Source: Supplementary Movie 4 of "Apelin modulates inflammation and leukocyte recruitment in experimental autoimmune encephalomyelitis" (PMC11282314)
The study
The authors give A13, an active 13-amino-acid form of apelin, to mice with brain inflammation and to cultured endothelial cells, and ask how it and its receptor APJ affect the passage of immune cells across vessel walls.

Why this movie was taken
It is one of four flow-assay conditions (control tdTomato or APJ-GFP cells, each with or without A13). Here a layer of human umbilical vein endothelial cells (HUVECs) expressing APJ fused to GFP was given A13 from 24 h before and LPS, to mimic inflammation, from 4 h before. Human CD4+ T cells were injected upstream under flow (0.8 dyn/cm²). Single panel, phase contrast only; no fluorescence is shown. In this channel the authors score T cells on top of the layer as white and those that have crossed it as black. The printed clock runs from 00:00 to 19:46 (min:s), about 22 s per frame over 56 frames; the methods give about 5 s between images. Flow direction is not stated. Scale bar 100 µm.

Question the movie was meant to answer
How do T cells behave on A13-treated, APJ-expressing endothelial cells under flow: do they attach, crawl or cross, and where?

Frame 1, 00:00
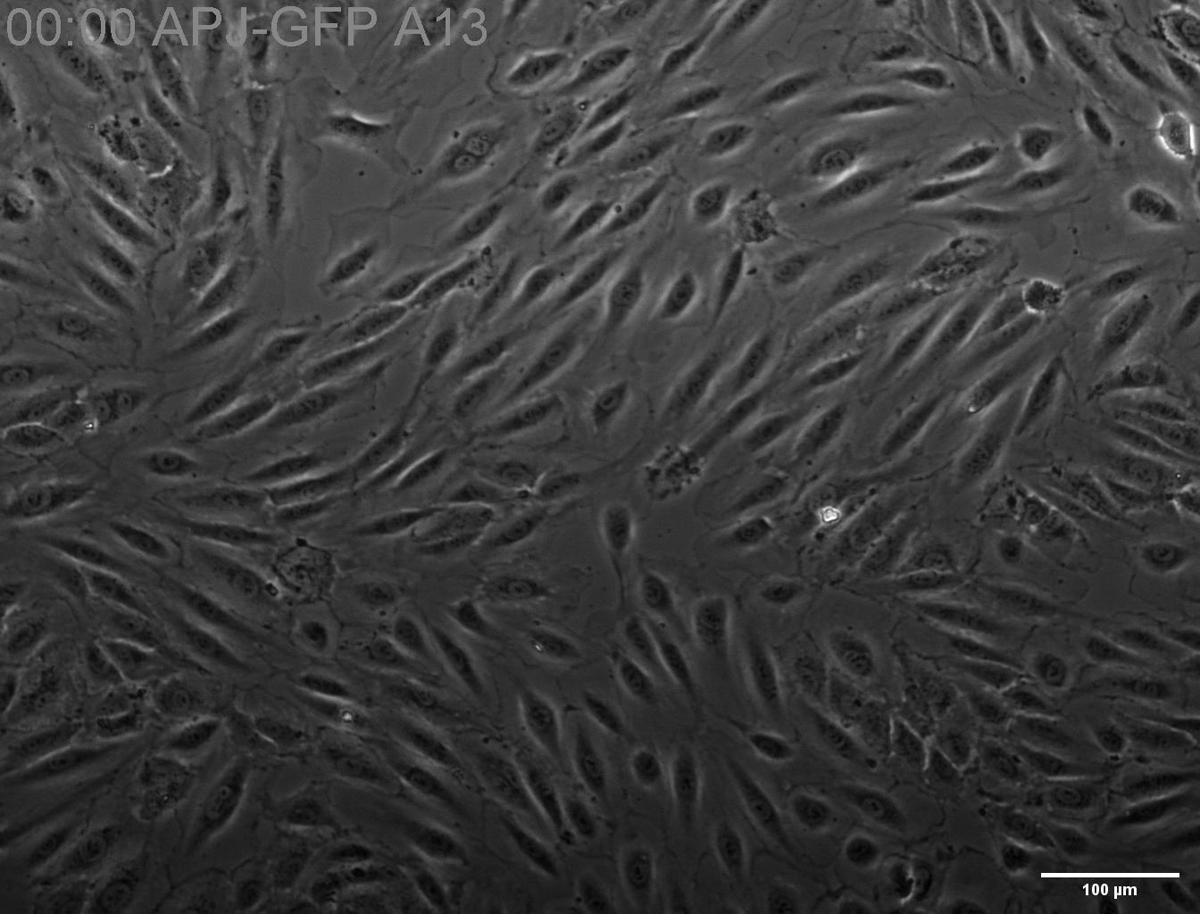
The endothelial cells form a nearly continuous sheet, standing in for the inner wall of an inflamed vessel. In other work, LPS makes such cells display selectins, ICAM-1 and VCAM-1. Passing T cells are slowed by these, arrest through the integrins LFA-1 and VLA-4, flatten and crawl, and then squeeze between cells or through one. APJ is a G-protein-coupled receptor, and 24 h of A13 may have changed junction tightness or adhesion molecule levels. The test is which of these steps the T cells still complete under gentle, venule-like shear. Phase contrast cannot show APJ or adhesion molecules, so only T-cell behaviour can report on them.

At the start, the sheet is almost free of T cells. The HUVECs are spindle-shaped, with nuclei and nucleoli visible, and they align in local swirls that differ across the field, so this is probably packing order from culture rather than alignment to flow. Thin, broad cell margins fill most spaces between the cell bodies. A few granular, ragged or rounded cells look stressed or dying, perhaps from LPS or culture. The few small, bright bodies could be early T cells or debris; only later movement can tell. No crossing can be scored yet.

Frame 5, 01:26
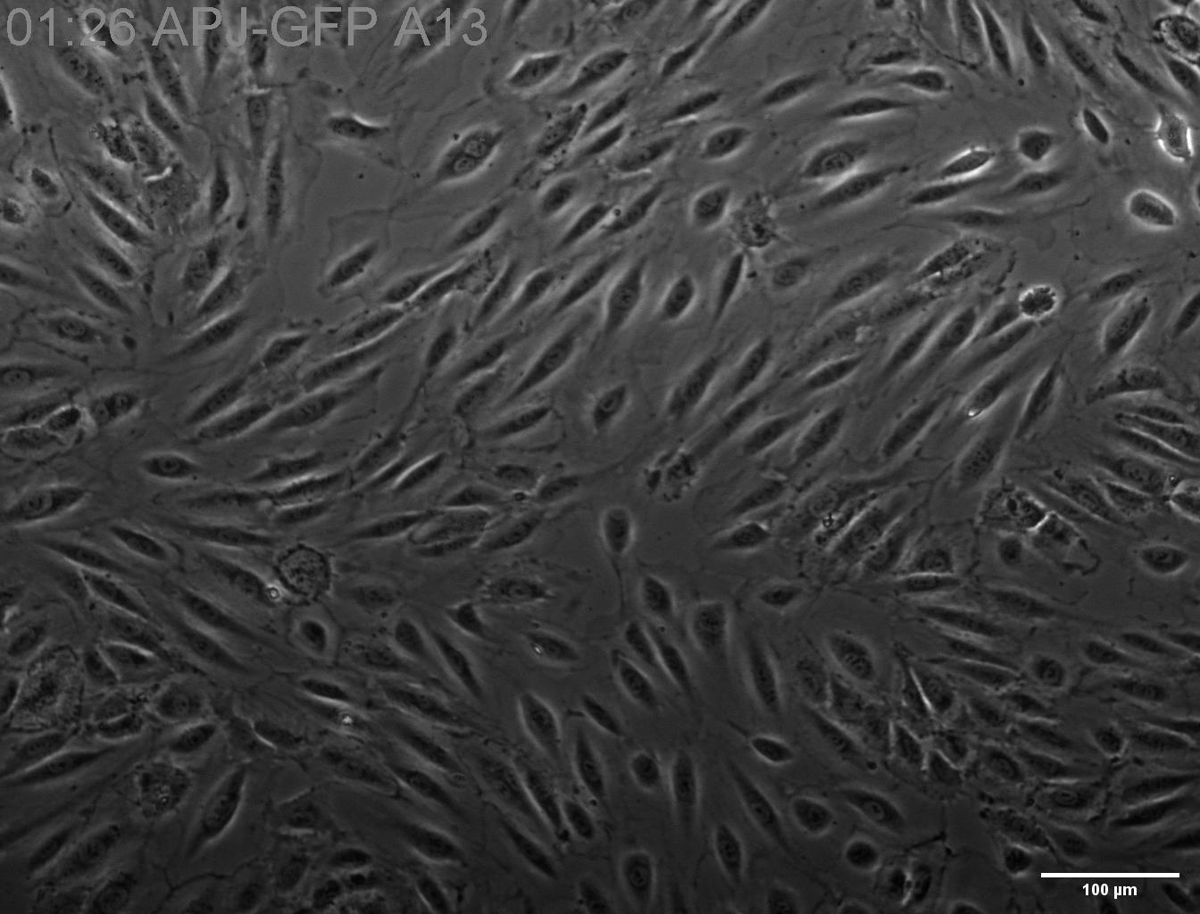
No T cell has clearly arrested yet, so the HUVECs' adhesion molecules remain largely untested. Short streaks, each caught only once over the sheet, are probably T cells or debris carried past by flow without stopping. Their side-to-side orientation suggests the flow axis but not its direction.

Meanwhile, some HUVECs are contracting. One broad cell with a visible nucleus condenses within about 40 s into a compact, granular body, while a nearby ragged cell rounds up; several neighbours gain brighter rims, which suggests thicker edges, although focus could add to this. Calcium- or Rho-driven actomyosin contraction could act this fast, perhaps in cells already stressed by LPS or newly exposed to shear. Most cells keep their shape and swirled packing, so the sheet as a whole is holding.

Of the earlier bright bodies, the brightest shrinks to a small ring within about 45 s. It was more likely a loose dying fragment than a crossing T cell, which should leave a dark, spread cell beneath the layer.

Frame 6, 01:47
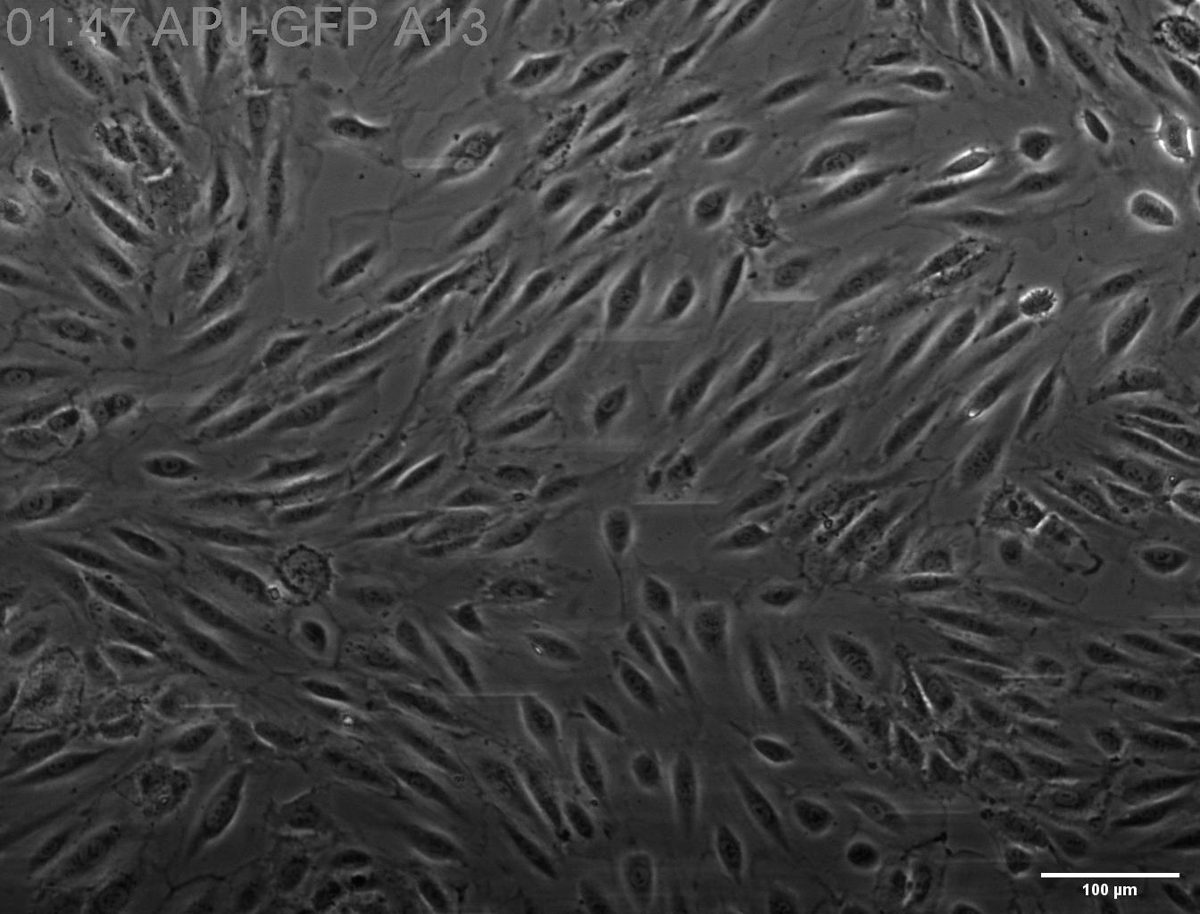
The main T-cell stream has probably reached this part of the layer, but the cells are still being carried past without attaching. About ten or more faint parallel streaks now cross the HUVECs, many more than before, which strengthens the earlier reading that such streaks are T cells in flow. Each is tens of micrometres long, several T-cell diameters, so these cells move too fast within one exposure to be held by integrins. Their shared orientation sets the flow axis, though not its direction.

No new round, bright T cell sits on the sheet, so arrest has not been tested for long enough to say anything about A13. In other work, brief selectin tethers must slow a cell before chemokine signals can activate its LFA-1 and VLA-4.

The HUVEC sheet largely keeps its shape and packing. A few ragged or granular cells still alter their outlines slightly, probably continued contraction in stressed cells, with no sign of contact with T cells.

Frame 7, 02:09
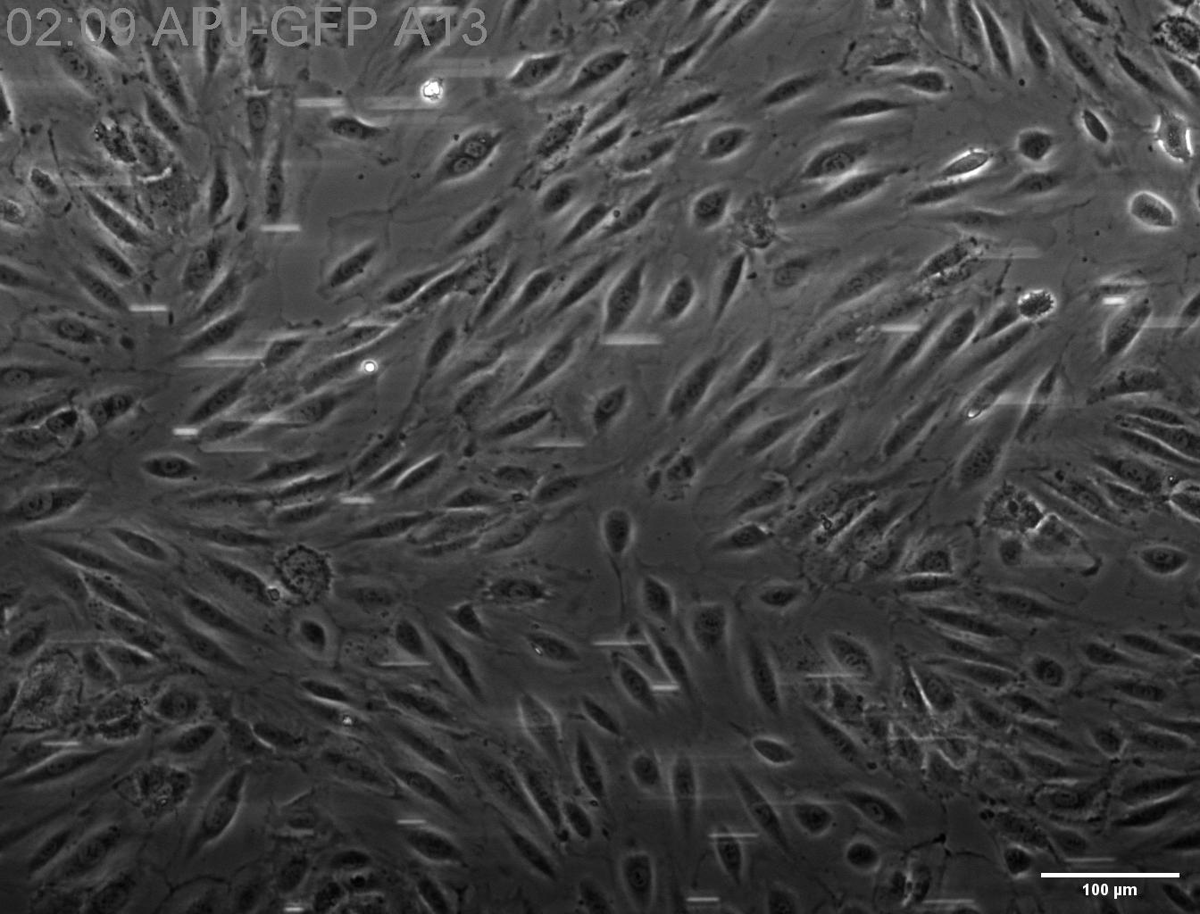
The T cells are now reaching the endothelial surface, and at least one appears to have been caught. A sharp, round, bright body about 10 µm across, the size of a lymphocyte, sits on a HUVEC where nothing was 22 s earlier. It barely moved during the exposure, unlike its smeared neighbours, so it is slowed or stopped. A larger, irregular bright body upon the sheet may be a second T cell, a small clump or debris. Both need to stay put before firm, integrin-held arrest can be claimed.

Passing T cells have also multiplied to several dozen streaks. Many are shorter and brighter than before, while others remain long and faint. Shear flow is slowest at the wall, so the short streaks are probably cells skimming the HUVECs. Brief selectin or VLA-4 tethers could slow them further, but streak length alone cannot show this.

The HUVEC sheet mostly holds its shape. No T cell has visibly flattened, crawled or turned dark, so crossing has not begun here.

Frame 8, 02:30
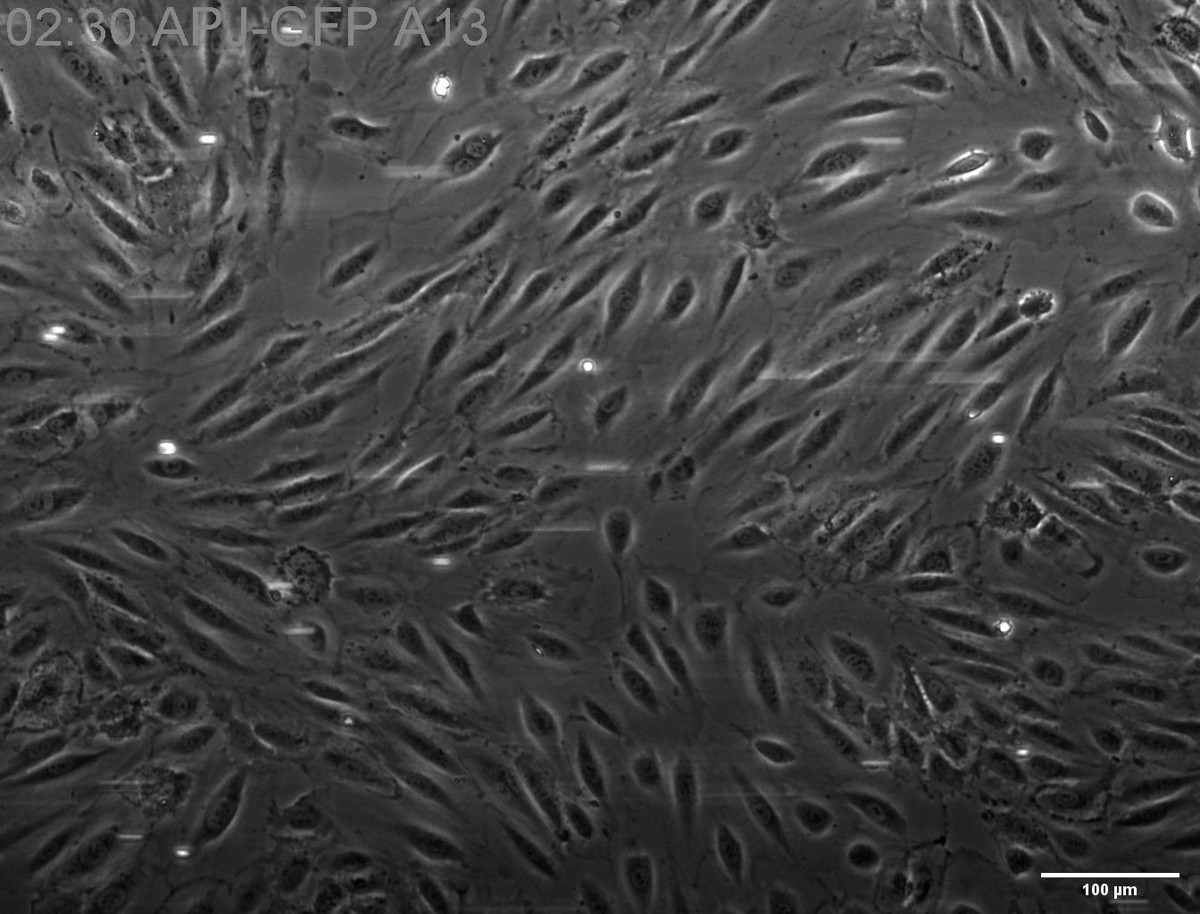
T cells are being slowed at the endothelial surface, but the first apparent capture was not firm arrest. The round cell seen on the HUVECs at 02:09 has left its spot. A similar sharp cell now lies about 155 µm away along the flow axis; if it is the same cell, it averaged roughly 7 µm/s. That would suit rolling on short-lived selectin or VLA-4 bonds, although detachment and replacement by another cell is equally possible at this interval.

More cells now appear as compact spots or very short streaks, including a second sharp, round one, while fewer long streaks pass overhead. More cells are therefore moving slowly near the wall, through tethering, settling or a drop in flow. The larger irregular body stays on the sheet but shifts about 8 µm, so it is loosely held, whether T cell, clump or debris.

The HUVECs show little change, and no T cell has clearly spread, crawled or crossed.

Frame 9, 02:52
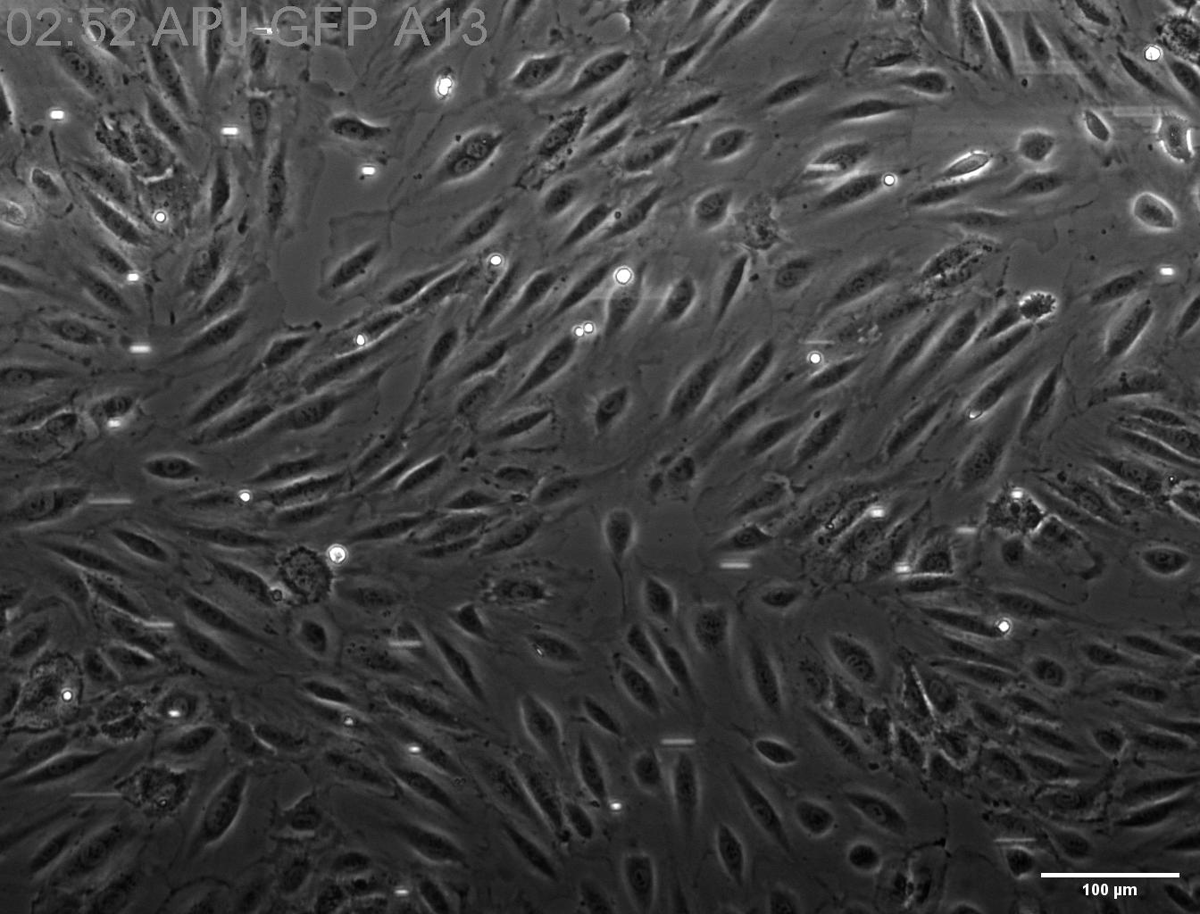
T cells are now being caught across much of the endothelial layer, and one shows the first persistence expected of firm arrest. The second sharp, round cell seen at 02:30 holds its position 22 s later, probably through LFA-1 or VLA-4 bonds to ICAM-1 or VCAM-1. The other sharp cell has left its spot, so capture is still reversible for some cells.

About a dozen new sharp, round T cells lie scattered over HUVEC bodies and thin margins, including a touching pair, with no obvious preferred site. Two are noticeably larger, perhaps activated blasts. Most remaining streaks are short, so many passing cells also move slowly near the wall; slower flow could contribute to both changes. The large irregular body shifts only about 2 µm, so it is held more firmly than I suggested.

The T cells remain bright and mostly round, with no clear spreading or crossing. The HUVEC sheet is essentially unchanged, so capture has not visibly disturbed it.

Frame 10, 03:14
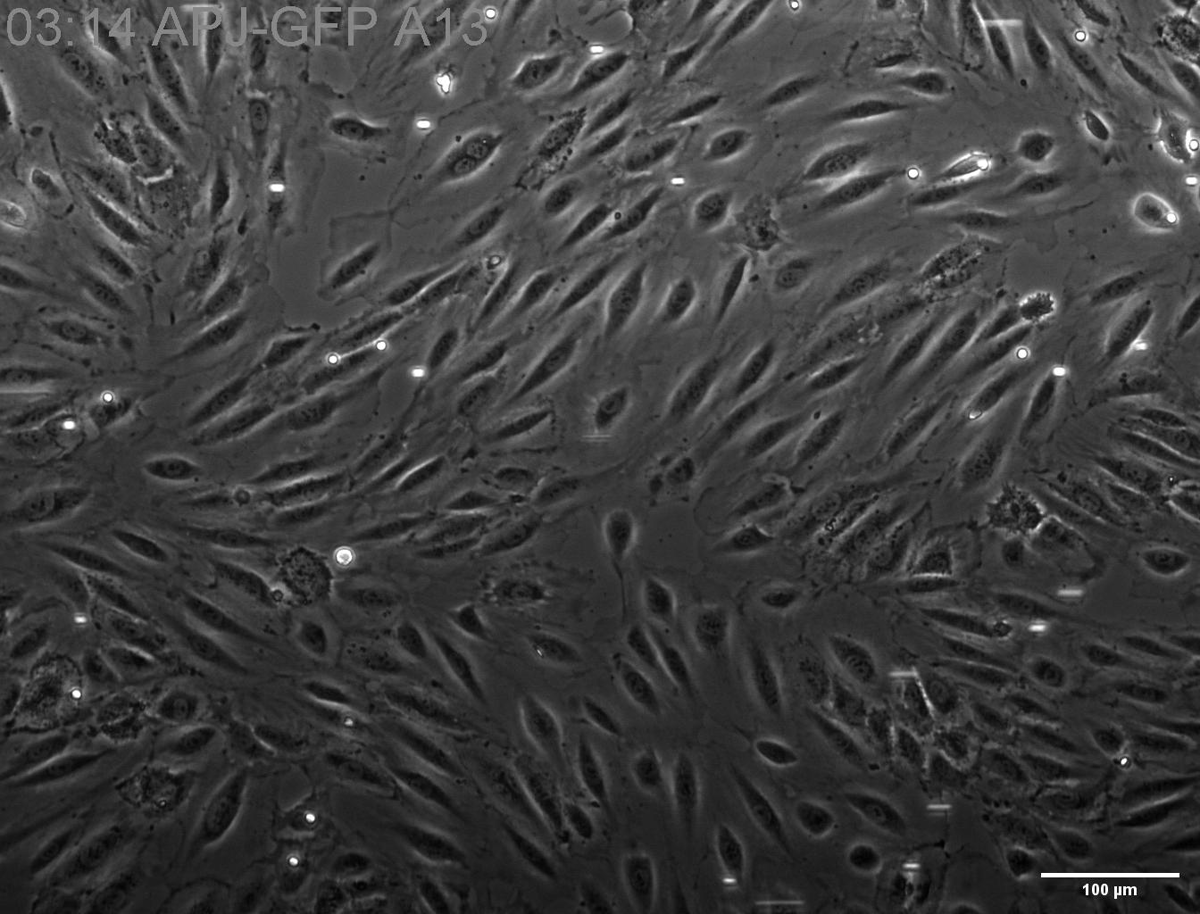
The T cells are sorting into those that let go and those that hold, and a few now seem to be going beyond simple capture. Three sites that held bright, round cells at 02:52 now hold small, darker bodies with much less halo. If these are the same cells, they have probably begun to flatten against the endothelium as integrins engage and actin reorganises. Twenty-two seconds is short for crossing, which usually takes minutes, so I would not score these as transmigrated; they need to stay dark.

Other contacts remain weak. The touching pair, one of the two large cells and several single cells have gone, while new round cells land elsewhere, one on the tip of a contracted, bright-rimmed HUVEC and another on the edge of a rounded one. The remaining large cell has shifted about 5 µm and a small one about 7 µm in the same direction along the flow axis, perhaps dragged by flow while still tethered.

The HUVEC sheet stays intact, with no visible gap opening beside the darkened cells.

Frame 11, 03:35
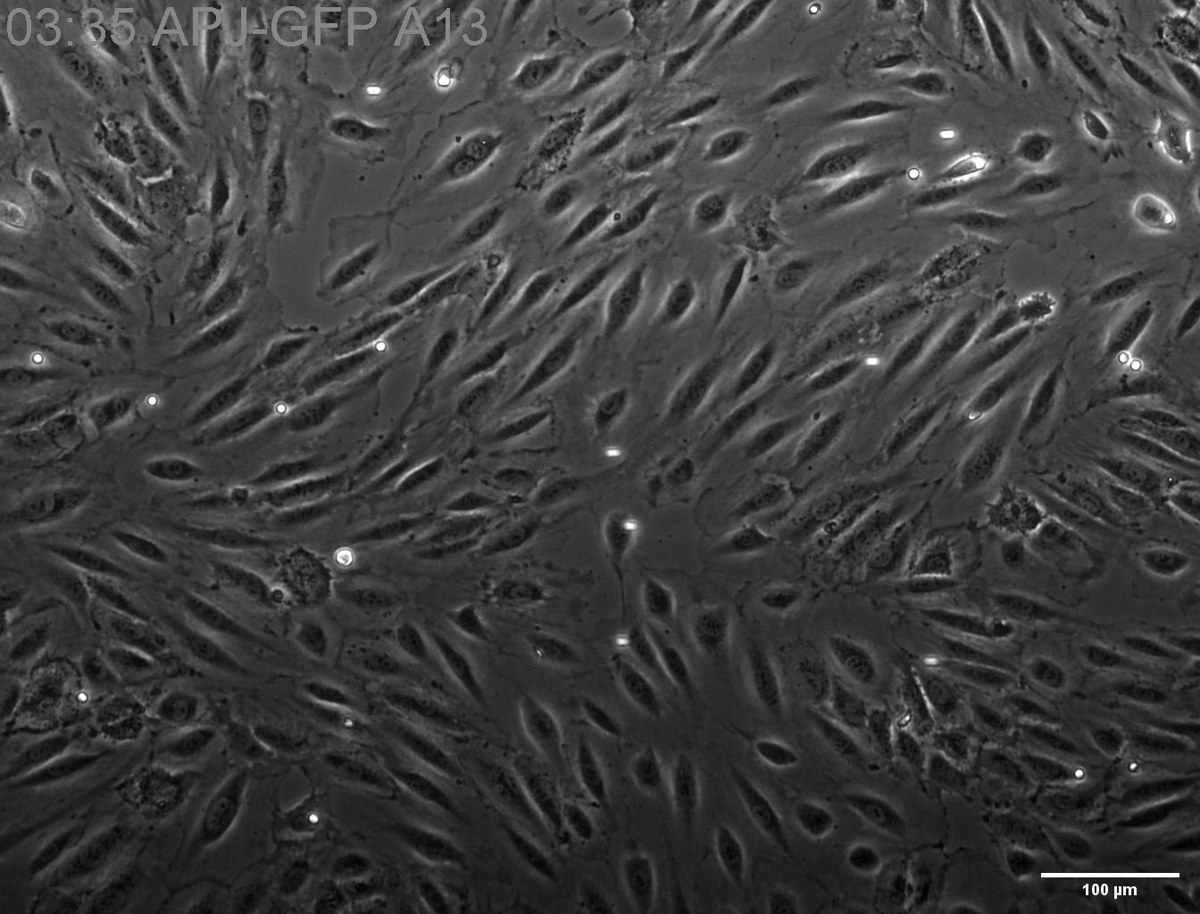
The T cells are moving from brief capture toward stable adhesion, and a few may now be starting to polarise. Several hold their sites on the HUVECs, including the remaining large cell, which has stopped shifting, and two smaller round cells within about 2 µm. This fits a growing number of LFA-1 and VLA-4 bonds. Other sites have emptied while new cells arrive, including a close pair, so capture stays reversible.

Three more adherent cells moved about 3 to 7 µm, all the same way along the flow axis. That shared direction favours drag by flow over self-directed crawling, and hints at the flow direction.

One newly arrived body is already irregular and elongated, wedged among the contracted, ragged HUVECs. It is probably a T cell polarising at a margin, though debris is possible. The darker cells I can still follow remain compact, so crossing is still not scorable.

Fewer streaks pass overhead, so delivery may be declining. The endothelial sheet holds.

